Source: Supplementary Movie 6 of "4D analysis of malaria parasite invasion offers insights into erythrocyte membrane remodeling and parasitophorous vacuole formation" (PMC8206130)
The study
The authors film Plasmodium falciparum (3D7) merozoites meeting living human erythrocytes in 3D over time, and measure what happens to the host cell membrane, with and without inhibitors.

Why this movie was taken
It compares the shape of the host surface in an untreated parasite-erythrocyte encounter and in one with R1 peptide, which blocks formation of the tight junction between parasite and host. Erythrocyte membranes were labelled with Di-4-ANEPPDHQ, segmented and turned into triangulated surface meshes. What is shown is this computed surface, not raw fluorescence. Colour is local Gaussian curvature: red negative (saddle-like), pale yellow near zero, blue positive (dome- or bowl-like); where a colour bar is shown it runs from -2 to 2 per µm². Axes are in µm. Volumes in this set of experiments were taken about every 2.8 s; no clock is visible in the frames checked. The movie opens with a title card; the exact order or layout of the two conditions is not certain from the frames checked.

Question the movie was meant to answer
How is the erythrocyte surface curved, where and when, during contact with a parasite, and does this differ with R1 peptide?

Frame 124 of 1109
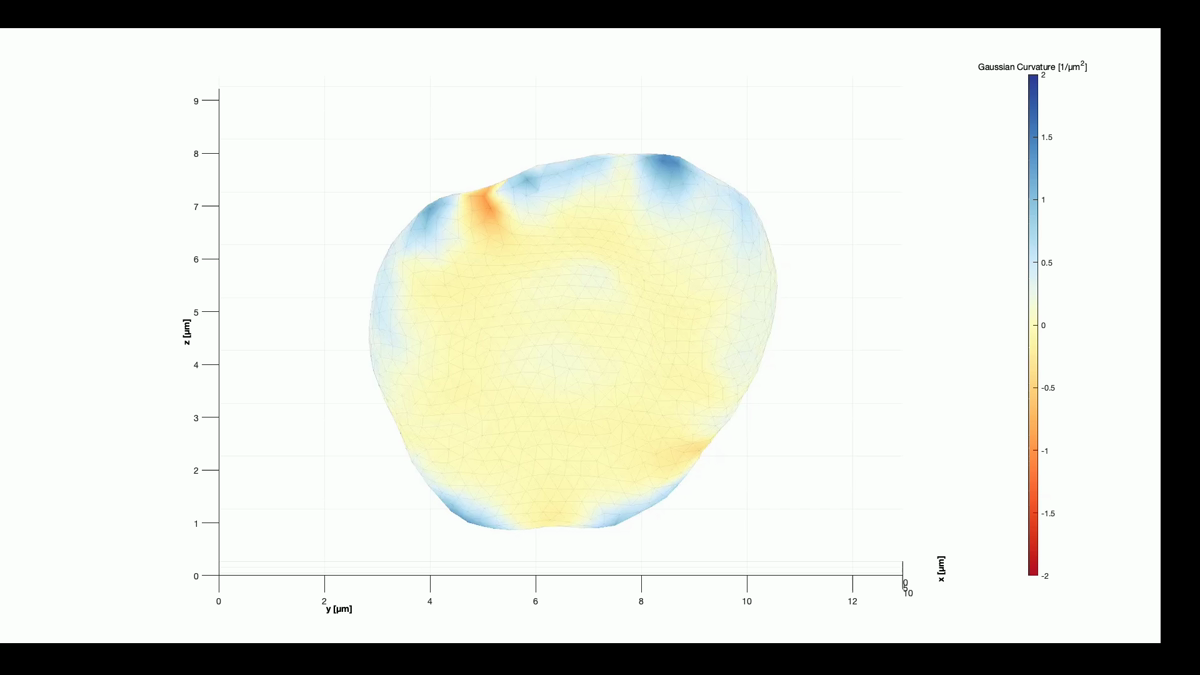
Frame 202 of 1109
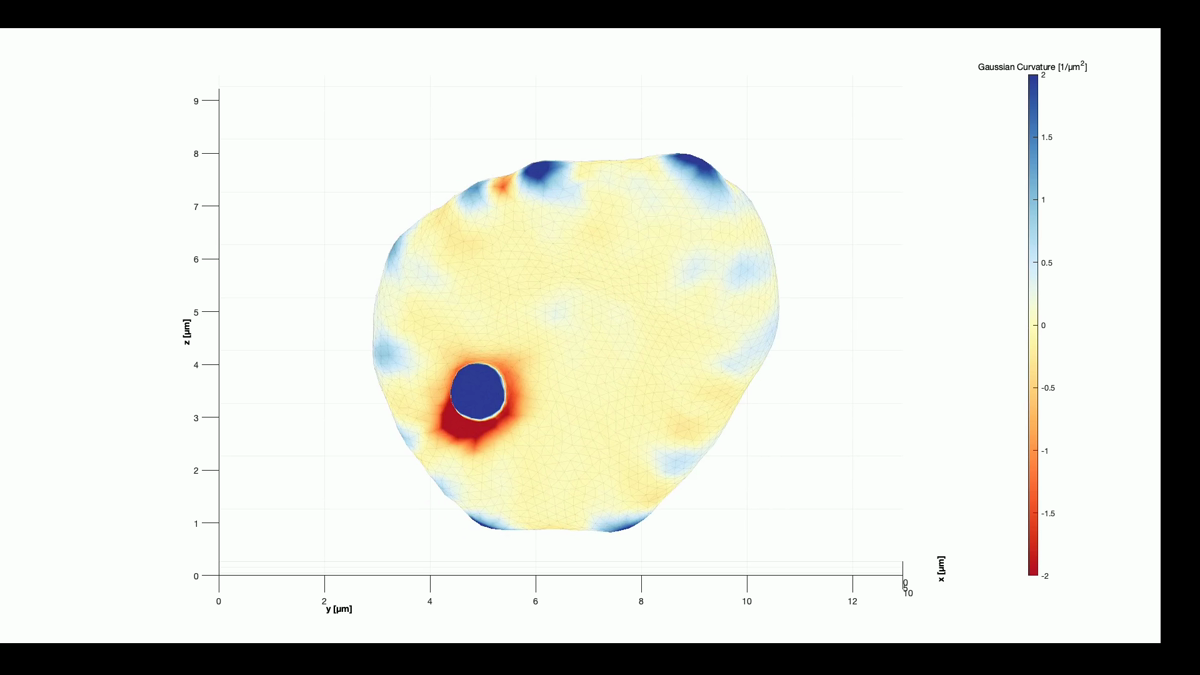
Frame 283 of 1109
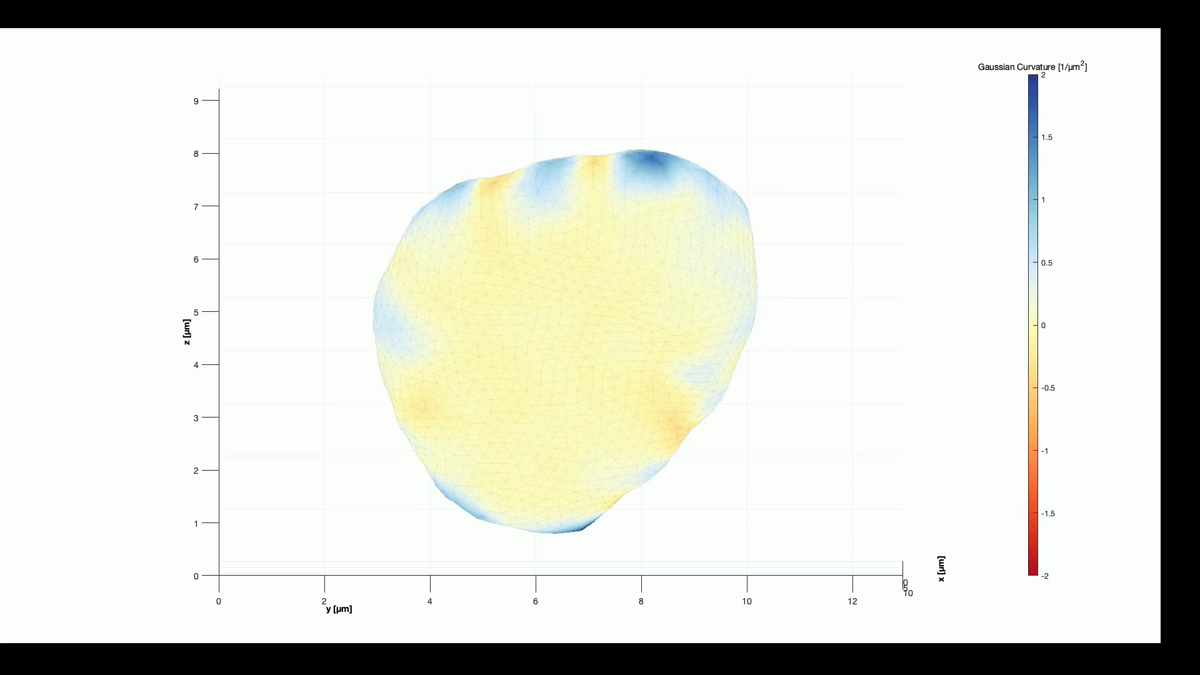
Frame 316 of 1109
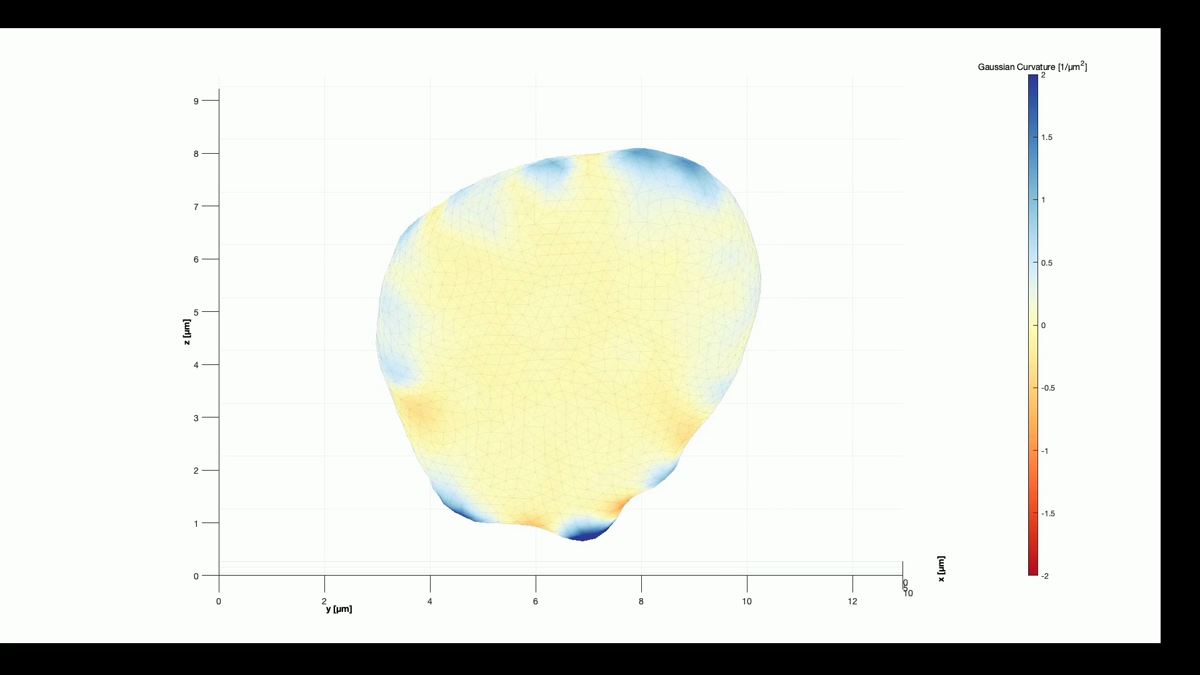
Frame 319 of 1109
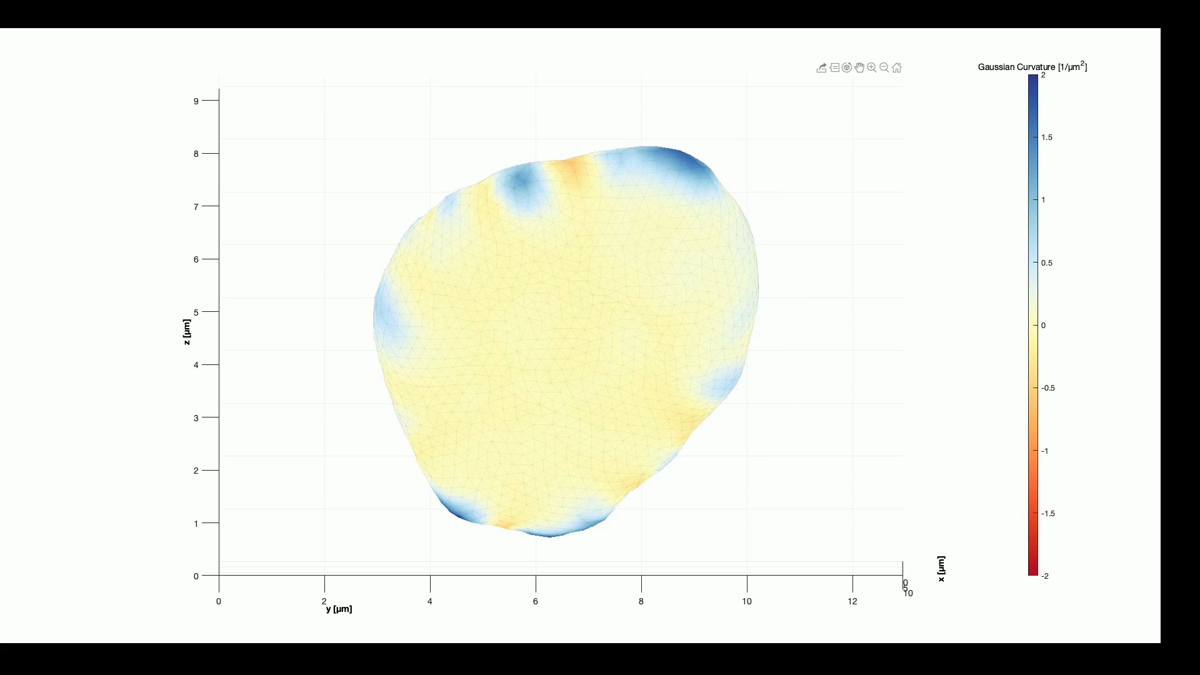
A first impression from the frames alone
Cell-wide rippling accompanies the first pit but not the second, and the cell is smoothest just after both close. In the sampled frames, while the first pit is open (193-210) the rim carries many alternating domes and saddles, with spoke-like ripples on the face edge far from the pit. By 228, with the second pit open and equally severe, most of this is gone. By 263 the surface is smoother than before contact. Host bending is therefore not purely local during the first entry. Inference: the first entry may meet slack membrane that wrinkles, and area lost to the first vacuole may then tighten the cell. A brief cell-wide calcium or skeletal response to the first parasite is another possibility. Noisier segmentation around the perforated mesh in these volumes could also contribute.

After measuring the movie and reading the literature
Rippling coincides with a change in mesh fineness
In one red cell, the computed surface looks more rippled at its rim while the first of two malaria parasites enters, but the surface was drawn with a finer mesh in those same volumes, so the contrast with the second entry cannot be read as biology; the later smoothness fits membrane loss that the paper already reports.

The test that would settle this, re-segmenting every volume at one vertex spacing against the raw membrane image, could not be run. Everything below rests on one cell entered by two parasites in turn.

When a malaria parasite enters a red cell, the host membrane folds in around it. The first reader saw the whole rim ripple during the first entry but not the second, with the cell smoothest afterwards.

The rim pattern is in the pixels. Rim curvature peaks go from 6.5 before contact to 10.5 in the first pit, 8.0 in the second and 6.7 after; rim spread goes 0.34, 0.47, 0.35, 0.29 per square micrometre. The face edge does not join in: its spread in the first pit equals that before contact (0.242 vs 0.239, p=0.66).

But the surface is a computed mesh, and its fineness changed. Mesh line density jumps 37% between two consecutive volumes at frame 183, where rippling starts; it drops at 213, when the first pit disappears, and at 247, as the second closes. Projected area hardly changes at the first step, so a change of cell size does not explain it. Methods state that segmentation parameters were altered during runs, and LimeSeg's vertex spacing sets the smallest feature that can be segmented. Over both pits, density and rim peaks correlate at 0.83. That spacing was changed by hand is my inference.

Several measurements go against a pure artefact. Only 1 of 3 mesh steps has a clear ripple jump, and the last has almost none. Within the first pit the correlation is not significant (n=8). Over 143-315, face spread does not follow density (-0.05). In simulation, noise amplification falls to 1.3 fold for broad bumps. Outline ripples 2-2.6 um long rise from 18 to 31 nm, stay at 31 nm through the early second pit, and fall to 19 nm at nearly constant density. That part may be real; if so, it begins before the first dimple is visible and overlaps the second entry, which contradicts the first-entry-only claim. Raw folds at the deformation stage occur in one cell of Movie 4; by eye, 0 of 2 raw double invasions showed first-entry rippling.

Later smoothness holds for face curvature, not the outline. The source paper reports surface loss and a rise in reduced volume with vacuole formation; projected area here falls about 8%.

Verdict: the first-versus-second contrast is confounded by mesh fineness (artefact about 55%, real broad deformation about 35%), and the smoothing is already explained.

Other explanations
1. Real broad deformation of the host beginning with the first merozoite's push and decaying over some tens of seconds (about 35%; it may coexist with the mesh effect). For: the 2-2.6 um outline mode rises at 183 and lasts to about 229, then halves at nearly constant mesh density; raw folds at the deformation stage in 1 cell of Movie 4. Against: onset coincides with a mesh step; not proved to be the same cell; deformation before entry is already described in the paper.
2. The first entry wrinkles slack membrane and then tightens the cell so that the second cannot ripple (about 5%). For: projected area falls between the entries. Against: early pit 2 carries the same 2-2.6 um ripple as pit 1 (30.8 vs 31.4 nm); 0 of 2 raw double invasions showed it by eye.
3. Cell-wide calcium or skeletal response (under 3%). Untested in this movie (no calcium channel); the paper describes a punctate apical flux.
4. Noise caused by the perforated mesh itself (under 3%). The ripple starts before the hole and is low in late pit 2 with the hole still open.

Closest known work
Nearest: PMC8206130 (source, opened in passages): same experiment; reports area loss and rounding and local pit curvature; off-pit ripple not found in what was read. PMC6318983, LimeSeg (opened, passages): d0 sets the smallest segmentable feature; general method. PMC7444595, PyCurv (opened, passages): robustness of curvature to noise grows with neighbourhood size; different material. PMC10721198 (opened, passages): theory of membrane tension opposing merozoite wrapping; no sequential entries or ripples in the passages read. PMC4184798 and PMC4344246: abstracts only, not opened. Left as new: only an undecided 2-2.6 um outline ripple in one cell, and the warning that mesh fineness changes across this movie.

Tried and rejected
Pit leakage: pit and fixed zones at both sites masked for face measures, the detected pit for rim measures. Duplicate frames: removed, leaving 132 volumes. Compression as cause of the mesh change: early blurred frames (123-139) left out of the pre window; the steps appear in three separate patches. Vertex-spot counts did not follow visible mesh density and were not used. Strict "mesh fineness explains everything" was rejected: 1 of 3 steps has a clear ripple jump, and face measures over 143-315 do not follow density. Exact raw cell not matched; Fig. 3a and Movie 4 example 3 is only a candidate.

